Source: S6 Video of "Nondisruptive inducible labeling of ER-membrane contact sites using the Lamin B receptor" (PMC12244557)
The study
The authors work on ways to mark, on demand in living human cells, the places where the endoplasmic reticulum (ER) lies close to other membranes. They use rapamycin, which makes an FKBP-tagged protein bind an FRB-tagged protein, to link an ER protein to an anchor on a chosen partner organelle.

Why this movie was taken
It tests mitochondria as the partner in a live mitotic HCT116 cell. Lamin B receptor (LBR), a protein of the ER and inner nuclear envelope, is tagged with FKBP-GFP at its own gene (left panel; green in merge). The mitochondrial anchor is MitoTrap, Mito-mCherry-FRB (middle panel; magenta in merge). The right panel is the merge, with DNA stained by SiR-DNA (blue). Insets enlarge the boxed region 3×. Rapamycin (200 nM) is added during frame 2. The printed clock (mm:ss) runs from −01:00 to +03:50 over 26 frames. Scale bar 10 µm.

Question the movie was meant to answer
Does the distribution of LBR or of the mitochondrial anchor change after rapamycin, and if so how, where and how fast?

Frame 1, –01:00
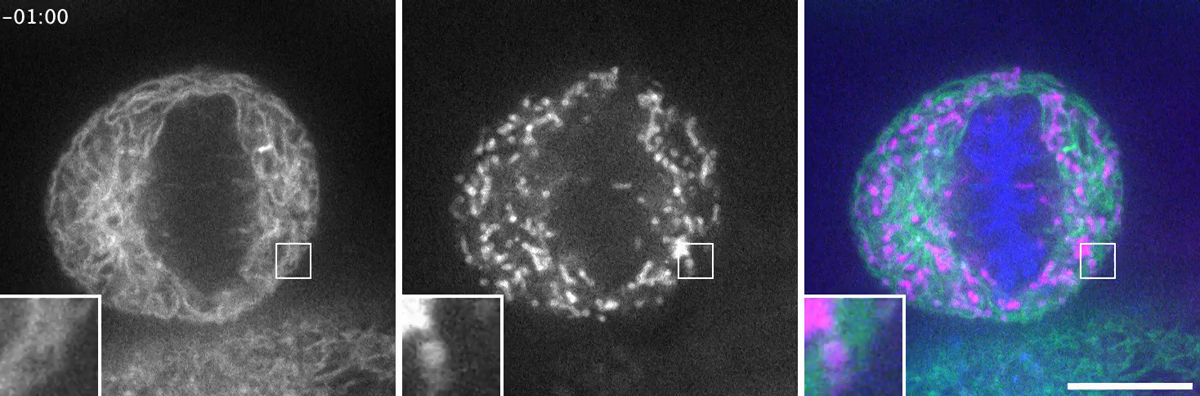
This HCT116 cell is in mitosis, around metaphase: its chromosomes are gathered into a broad plate, and the nuclear envelope has broken down. In interphase, LBR sits mainly in the inner nuclear membrane, bound to lamins and chromatin. In mitosis it loses those attachments and spreads into the ER, where it can diffuse in the membrane. Here LBR duly outlines a continuous network of ER tubules and sheets between the cell edge and a clear central zone, with no rim around the DNA. The spindle probably occupies that zone and keeps most membrane out.

The mitochondria, marked by MitoTrap on their outer membrane, are short separate rods and dots scattered through the ER-filled cytoplasm, with only a few in the central zone. The neighbouring cell has LBR but no obvious MitoTrap, so it probably lacks the anchor.

ER and mitochondria normally touch at small contact sites, but without rapamycin FKBP and FRB do not bind. LBR accordingly shows no general enrichment at mitochondria, including in the boxed region; this is the baseline. Rapamycin should bridge the tags only where the two membranes lie within reach. The test is whether mobile LBR then collects at such sites, whether the mitochondria themselves are rearranged, or neither.

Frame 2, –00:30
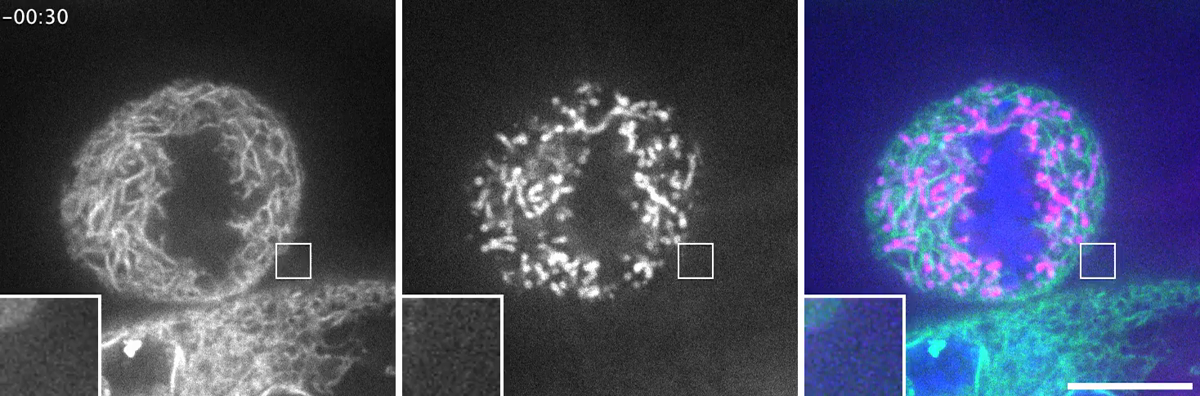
Rapamycin is being added around now, but LBR has not visibly moved onto mitochondria. LBR still runs along continuous ER tubules, and the MitoTrap-marked mitochondria remain separate rods, dots and a few longer threads lying between them. Either the drug has not yet reached and bridged enough tags, or any bridging is too slight to see.

The mitotic cell's smaller outline and narrower central zone, and the mitochondria's altered pattern, most likely reflect a shift in focal plane during drug addition, because the flat neighbour also comes into focus. The boxed region now lies mostly outside the cell, so it says nothing about contacts.

The neighbour offers a useful contrast: its LBR forms a bright rim around an intact nucleus, with a bright patch inside that may be an envelope fold, as well as a peripheral ER network. It is therefore in interphase, with much LBR held at the envelope, whereas the mitotic cell's LBR is dispersed through the ER. The neighbour still shows no MitoTrap, supporting the earlier inference.

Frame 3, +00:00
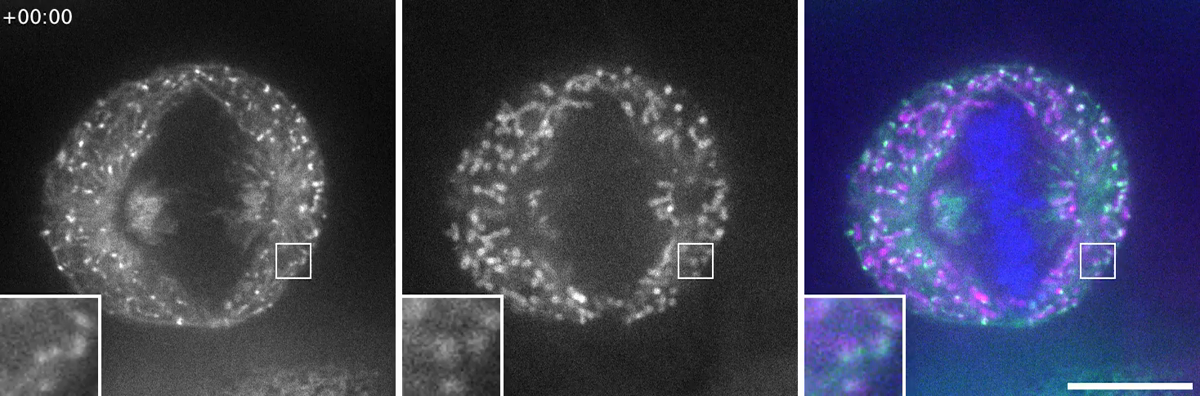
LBR has begun collecting into discrete spots on mitochondria, within about 30 seconds of drug addition. Bright LBR puncta now stud the cytoplasm, especially near the cell edge, while the ER network between them has faded to a haze. The neighbour has dropped out of focus, so a new plane explains some of the change, but neither earlier plane showed such puncta.

The location is the stronger evidence: more than four in five LBR puncta now lie on MitoTrap-marked mitochondria, whereas the brightest points of the ER network before did so in only about a third of cases, close to chance. Rapamycin is probably bridging LBR to MitoTrap where ER and mitochondria lie within reach. LBR diffusing along the ER would be caught there, draining the surrounding membrane. LBR does not coat whole organelles, as expected if only the parts near ER capture it. This movie has no second ER marker, so ER fragmentation is not excluded. It is less likely, because in the study's companion interphase movie LBR is drawn into spots at the plasma membrane while Sec61β still shows a continuous ER.

MitoTrap still labels separate rods and dots, so mitochondria show no wholesale clumping. The plate is now seen more edge-on, with diffuse LBR patches on either side, probably ER membrane near the spindle poles that is not yet depleted.

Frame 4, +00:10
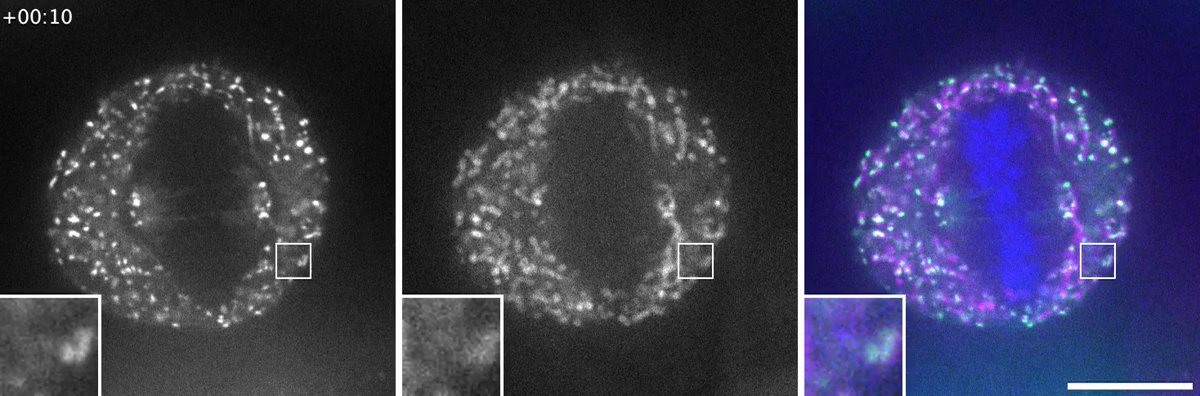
LBR is still being captured, and within 10 s the capture has spread from the cell edge into deeper cytoplasm and the spindle-pole regions. Puncta near the edge barely increase in number, while those deeper in the cell rise by more than half. The puncta also brighten and nearly all now lie on MitoTrap-marked mitochondria. The ER haze between them has dimmed further, which fits LBR diffusing through continuous ER and being held where rapamycin bridges it to MitoTrap. Some of the dimming is not capture, because the out-of-focus neighbour dims by a similar proportion, but that cannot explain puncta growing brighter.

The polar regions show the process best: the diffuse LBR patches lose about half their excess signal and tight clusters of bright spots appear among them, close to MitoTrap-marked mitochondria. This supports the earlier guess that the patches were ER not yet depleted. Their lag may reflect fewer mitochondria there. Depletion is incomplete, since a polar haze and faint LBR strands persist beside and across the spindle.

The mitochondria remain distinct rods and dots, and MitoTrap does not condense into matching bright spots. LBR is therefore the partner that visibly redistributes. Most of it sits in patches smaller than the mitochondrion beneath, although along one edge of the spindle zone a short LBR bar already follows a MitoTrap rod. In the boxed region LBR forms a brighter cluster over only faint MitoTrap, so that site is weak evidence for contact.

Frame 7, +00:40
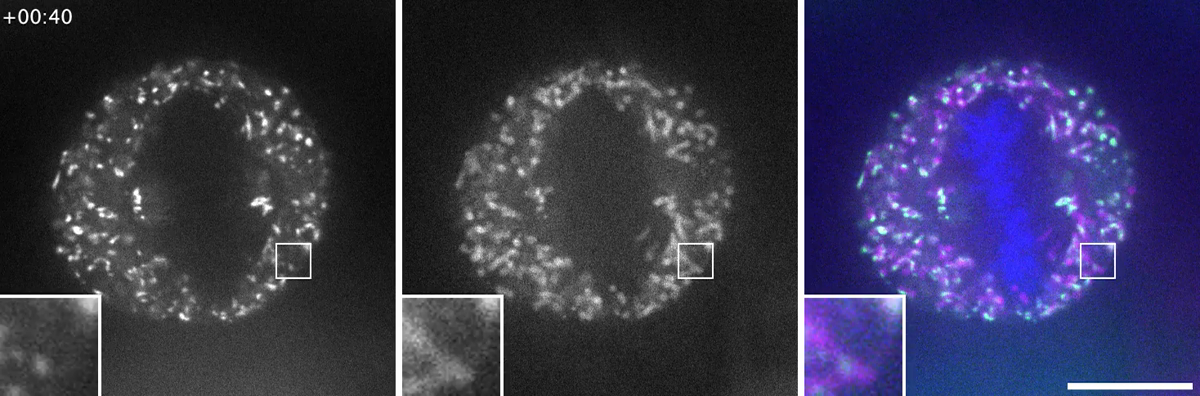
The capture of LBR finishes over these 30 s rather than entering a new phase. The match between LBR and MitoTrap rises only slightly after +00:10, and LBR patches become neither steadily more numerous nor longer. The last visible change is near the spindle: the diffuse polar signal drains further by about +00:20, and the faint strands across the spindle thin until they are no longer evident. That fits the last readily mobile LBR diffusing to bridged sites, although slight focal drift could also hide thin strands. A weak haze stays beside one pole.

Among the spots are short LBR bars, including in the polar clusters, where they lie against MitoTrap-marked mitochondria. Most mitochondria carry LBR along only part of their length, and a few along nearly all of it. This variety is probably set by how much ER lies alongside each one.

The mitochondria shift a little but stay separate. MitoTrap now tends to be brighter where LBR sits, yet it has become no more uneven along mitochondria overall. Stretches that are in focus would look brighter for both proteins, so a small gathering of the anchor is possible but unproven. In the boxed region the earlier LBR cluster has gone, and small LBR spots now lie along or near a MitoTrap-marked thread, which is somewhat better evidence for local contacts.

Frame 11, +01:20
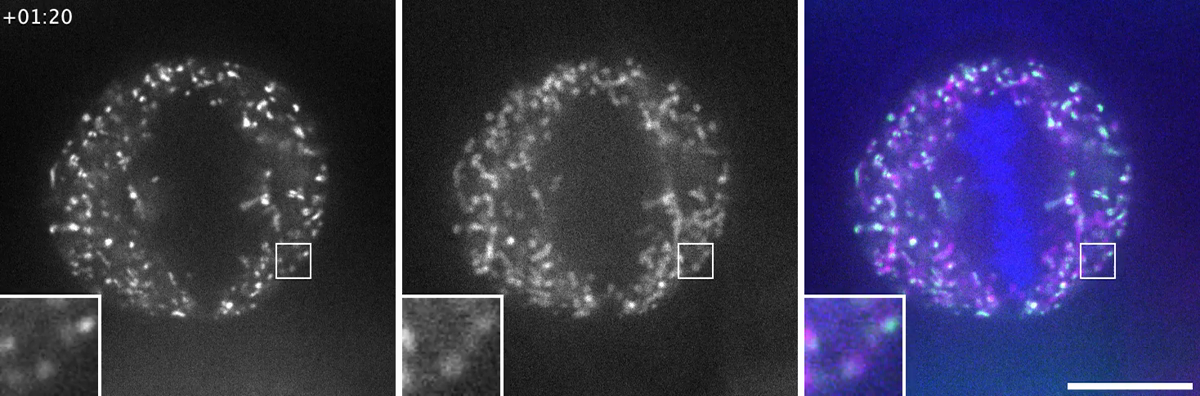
The capture of LBR has levelled off: over these 40 s, LBR stays in separate spots and short bars, with no wave of new sites, no lengthening or merging across the cell and no return of the ER network. The accessible mobile pool is probably mostly used up, with LBR held by rapamycin bridges to MitoTrap. LBR dims by several per cent as a whole, and the unanchored neighbour dims about as much, so this is probably photobleaching rather than release. A faint haze beside one pole persists, so some LBR may remain free or out of focus.

The sites still move. The cluster at one pole loosens gradually to a spot with a faint tail. The other extends into a bar that points into the spindle zone along a MitoTrap-marked rod, which becomes dimmer by +01:20. Here LBR and mitochondrion change shape together, as expected if the membranes are linked; mitochondria moving or tilting through the plane could explain both changes without LBR being released.

A few MitoTrap spots now look brighter, but only at the end; end-on mitochondria could explain them, so anchor clustering is unproven. The chromosomes remain in a plate, with no anaphase separation.

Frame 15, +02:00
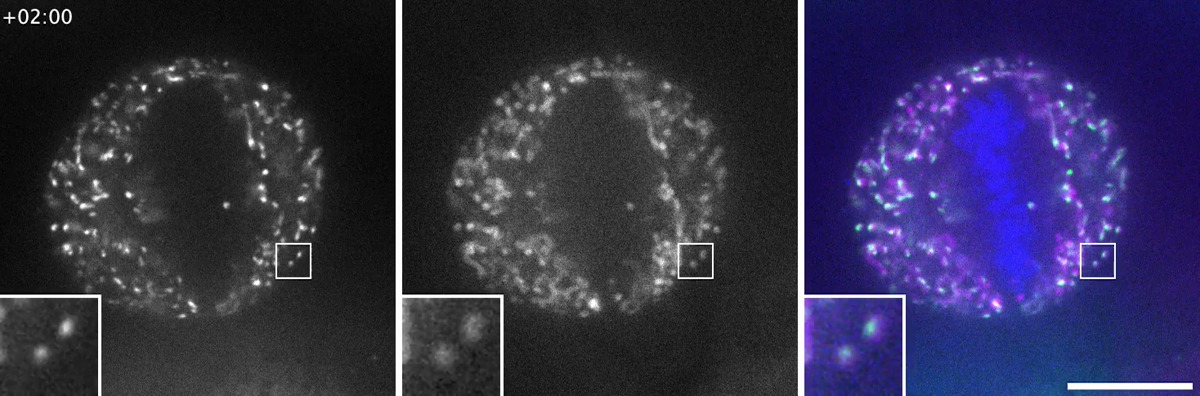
The captured LBR now behaves as a stable set of ER–mitochondria links: over these 40 s it stays in spots and short bars, its overall match to MitoTrap does not change, and the ER network does not refill. This fits rapamycin holding LBR in place while the organelles keep moving.

Single links are easier to see. In the boxed region, two compact LBR spots each lie on or beside a broader MitoTrap spot. At one pole, the LBR bar that pointed into the spindle zone fades at +01:30, leaving a bright LBR spot near where its tip had been. By +01:40 the spot lies nearly a micrometre farther from the pole, and it then stays within the spindle zone. A faint MitoTrap spot accompanies it throughout. ER membrane and a mitochondrion therefore probably travel as a linked pair. The spot may be the end of the same mitochondrion, detached or with its middle tilted out of the plane, though a separate pair arriving from another plane is also possible.

Along one edge of the spindle zone, a long mitochondrial thread comes into view. LBR follows part of it as a line but is beaded farther along, so contact length probably varies. LBR spreading along that stretch is possible, but the thread's tilting into focus could look the same.

MitoTrap shows no progressive clustering, the polar haze persists and the chromosomes remain in a plate.

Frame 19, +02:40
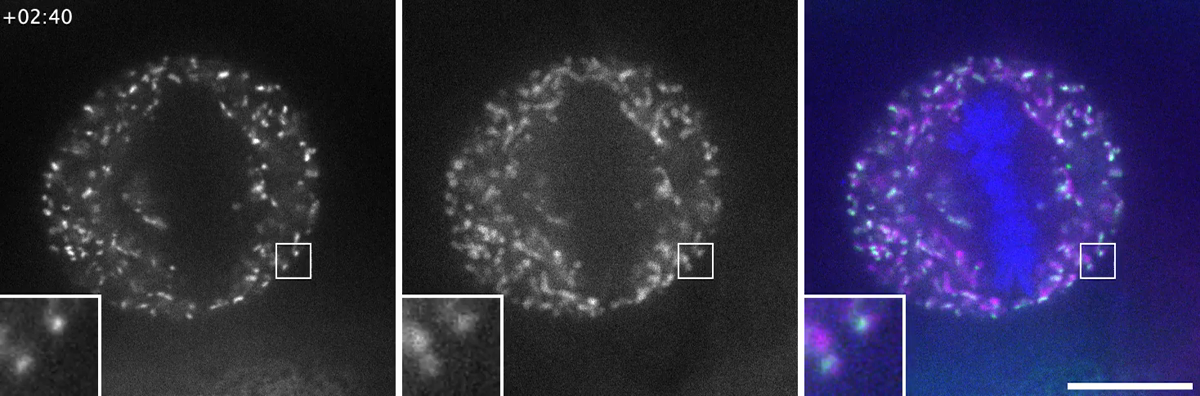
The LBR–mitochondria links still look stable: LBR remains in spots and short bars, the ER network does not refill, and the mitochondria rearrange around one another without clumping. This fits rapamycin bridges outlasting organelle movement, although individual sites in the crowded cytoplasm cannot all be followed.

The lone LBR spot in the spindle zone stays bright through +02:30, then at +02:40 dims by more than half to a faint blur in nearly the same place, and its MitoTrap partner dims by a similar share. Loss of both together suggests that the pair is sinking out of the focal plane, not that LBR has been released. Along the edge of the spindle zone, a MitoTrap-marked thread is still present at +02:30 and +02:40, though it was broken up in between views. LBR now lies on it as short patches. If it is the same thread as before, LBR has not spread to cover it, but changing focus prevents a firm match.

Beside one pole, part of the persistent haze sharpens into an LBR bar over a faint MitoTrap rod by +02:30. Some of what I read as free LBR was therefore probably a contact lying out of focus, though late capture is possible.

In the boxed region, LBR spots still sit on or beside MitoTrap as another mitochondrion moves in. The chromosomes remain in a plate.

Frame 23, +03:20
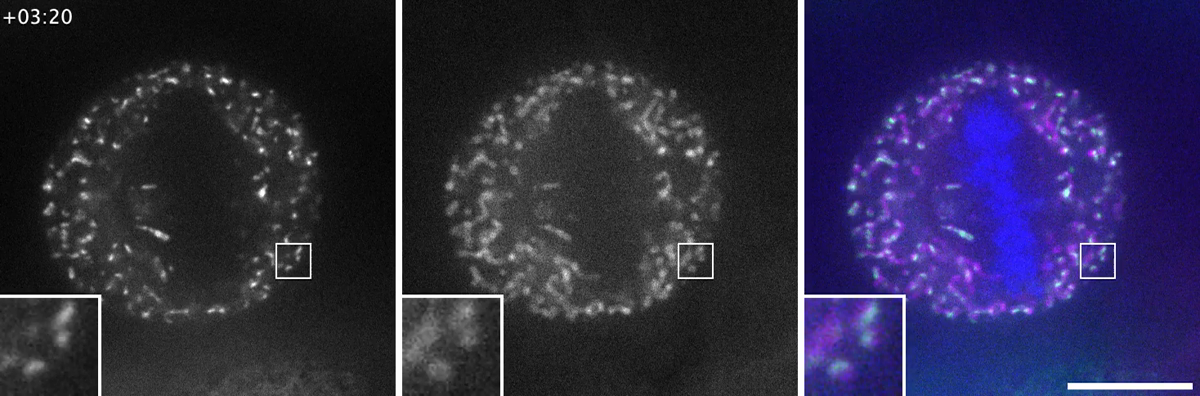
The captured LBR still marks lasting ER–mitochondria links, and those near one pole now show how long a contact can be. The LBR bar there sharpens by +02:50 and persists to +03:20, turning slightly as its MitoTrap rod turns with it. A second, shorter LBR bar resolves nearby by +03:10, also on a MitoTrap rod. Both emerge where haze lay, strengthening the idea that much of it was out-of-focus contact, though late capture is possible and some haze remains.

The longer bar, though uneven, runs along most of its visible mitochondrion, while most other mitochondria carry LBR on only part of their length. ER probably lies along one side of this mitochondrion.

In the boxed region, an LBR spot becomes a curved bar by +02:50, then reads as two beads at +03:20. That reversal suggests a contact bending or tilting rather than steadily zippering. In the spindle zone, the faint LBR blur left by the lone spot lingers to about +03:10 and is then lost, as expected for a pair leaving the focal plane. The mitochondria remain separate, the ER network does not refill, and the chromosomes stay in a plate.

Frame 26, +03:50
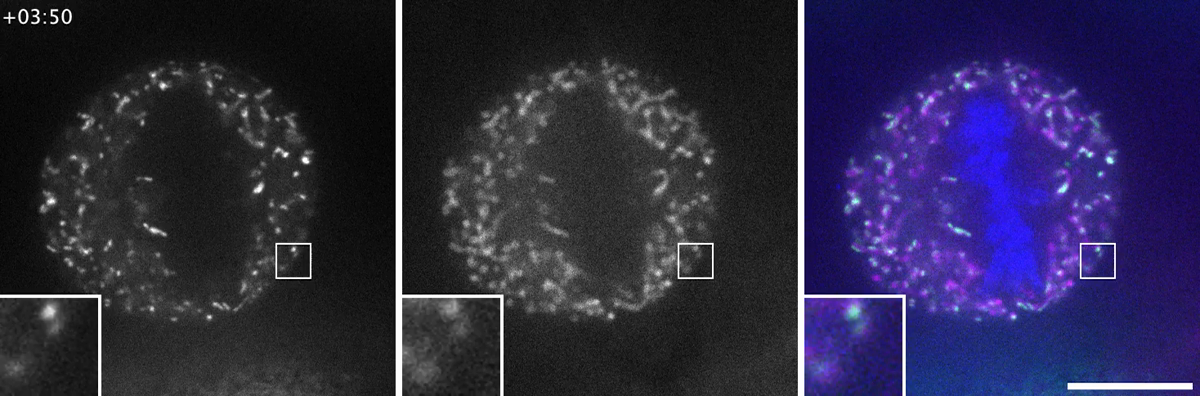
The system ends in the state it reached within about a minute of rapamycin: LBR stays held in spots and bars on mitochondria, and the ER network does not refill. LBR is now clearly dimmer than when capture finished, in spots and haze alike. The unanchored neighbour has also dimmed, though somewhat less, so photobleaching probably accounts for most of it, and nearly all the remaining LBR spots still lie on mitochondria. Both LBR bars near one pole persist on their MitoTrap rods. The shorter one bends at +03:40 and straightens by +03:50 with its mitochondrion, as expected if the membranes are tethered.

Coverage still differs between mitochondria. A MitoTrap thread reaching toward the chromosomes carries little LBR through +03:40, then leaves view, whereas several rods on the opposite side carry LBR bars. Probably only stretches with ER within reach capture LBR. In the boxed region, the beads blur into a streak, then a compact spot beside MitoTrap, more likely movement through focus than remodelling.

Overall, LBR redistributes quickly while MitoTrap shows no matching clustering. Without a second ER marker, the movie cannot show whether rapamycin only reveals existing contacts or also extends them. The chromosomes remain in a plate.

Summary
In this mitotic HCT116 cell the nuclear envelope has broken down, and LBR is dispersed through a continuous ER network around a spindle zone that largely excludes membrane (–01:00). Mitochondria carrying MitoTrap lie among the ER as separate rods and dots. Rapamycin enters at about –00:30, when LBR is still network-like. By +00:00 LBR has gathered into puncta on mitochondria, first near the cell edge. By +00:10 the deeper cytoplasm follows, and the diffuse patches near the spindle poles drain by about +00:20, leaving a weak haze. The simplest mechanism is diffusion and capture: mobile LBR moves along the ER until rapamycin bridges it to MitoTrap where the membranes lie within reach, draining LBR from elsewhere.

From about +00:40 to +03:50 the pattern is stable. LBR stays in spots and bars that shift with mitochondria, and the network does not refill. LBR dims overall, but the unanchored neighbour dims too, so this is probably mostly photobleaching. The mitochondria do not clump, and the chromosomes remain in a metaphase-like plate.

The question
LBR changes clearly: it leaves the ER network for discrete spots and short bars on mitochondria throughout the cytoplasm. Before rapamycin the brightest LBR points lie on mitochondria about as often as chance; afterwards more than nine in ten do. The change begins between –00:30 and +00:00, is mostly complete by +00:10 and has levelled off by about +00:40 (compare –01:00, +00:00 and +00:10; +02:40 and +03:50 show persistence). The mitochondrial anchor shows no redistribution of similar size. MitoTrap stays along rods and dots. It tends to be brighter under LBR after rapamycin, but focus could cause this, so slight local gathering is not excluded.

So the movie answers distribution, place and timing clearly for LBR, and fairly well for the anchor. It only partly supports calling these sites pre-existing contacts, because it has no independent ER or contact marker. Companion interphase movies help: without an anchor, LBR dims without a comparable gathering into spots after rapamycin, and when LBR is drawn into spots at the plasma membrane, Sec61β still shows a continuous ER.

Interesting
1. LBR near the spindle poles is captured later: diffuse patches at +00:00 have only half drained by +00:10, when spots appear among them. Sparse mitochondria or slower ER exchange there could explain this. Confidence is moderate, given one cell and changing focus. Volumetric imaging and photobleaching of polar and peripheral LBR would test it.

2. Contact extent differs between mitochondria: at +03:50 LBR runs along much of one rod near a pole, while other mitochondria carry only patches. In a companion movie of a mitotic cell, FKBP-tagged Sec61β instead ends up outlining whole mitochondria after several minutes. The mitochondrial surface can therefore accept much more ER protein, and the choice or amount of ER protein may decide whether contacts are marked or extended. I am fairly confident of the difference, not its cause. Electron microscopy with and without rapamycin, and matched expression of the two proteins, would distinguish these.

3. LBR concentrates far more than MitoTrap. The anchor may outnumber LBR or diffuse less freely in the outer membrane. Confidence in the asymmetry is good, but the explanation is a guess. Calibrated copy numbers, MitoTrap photobleaching and titrated anchor expression would test it.

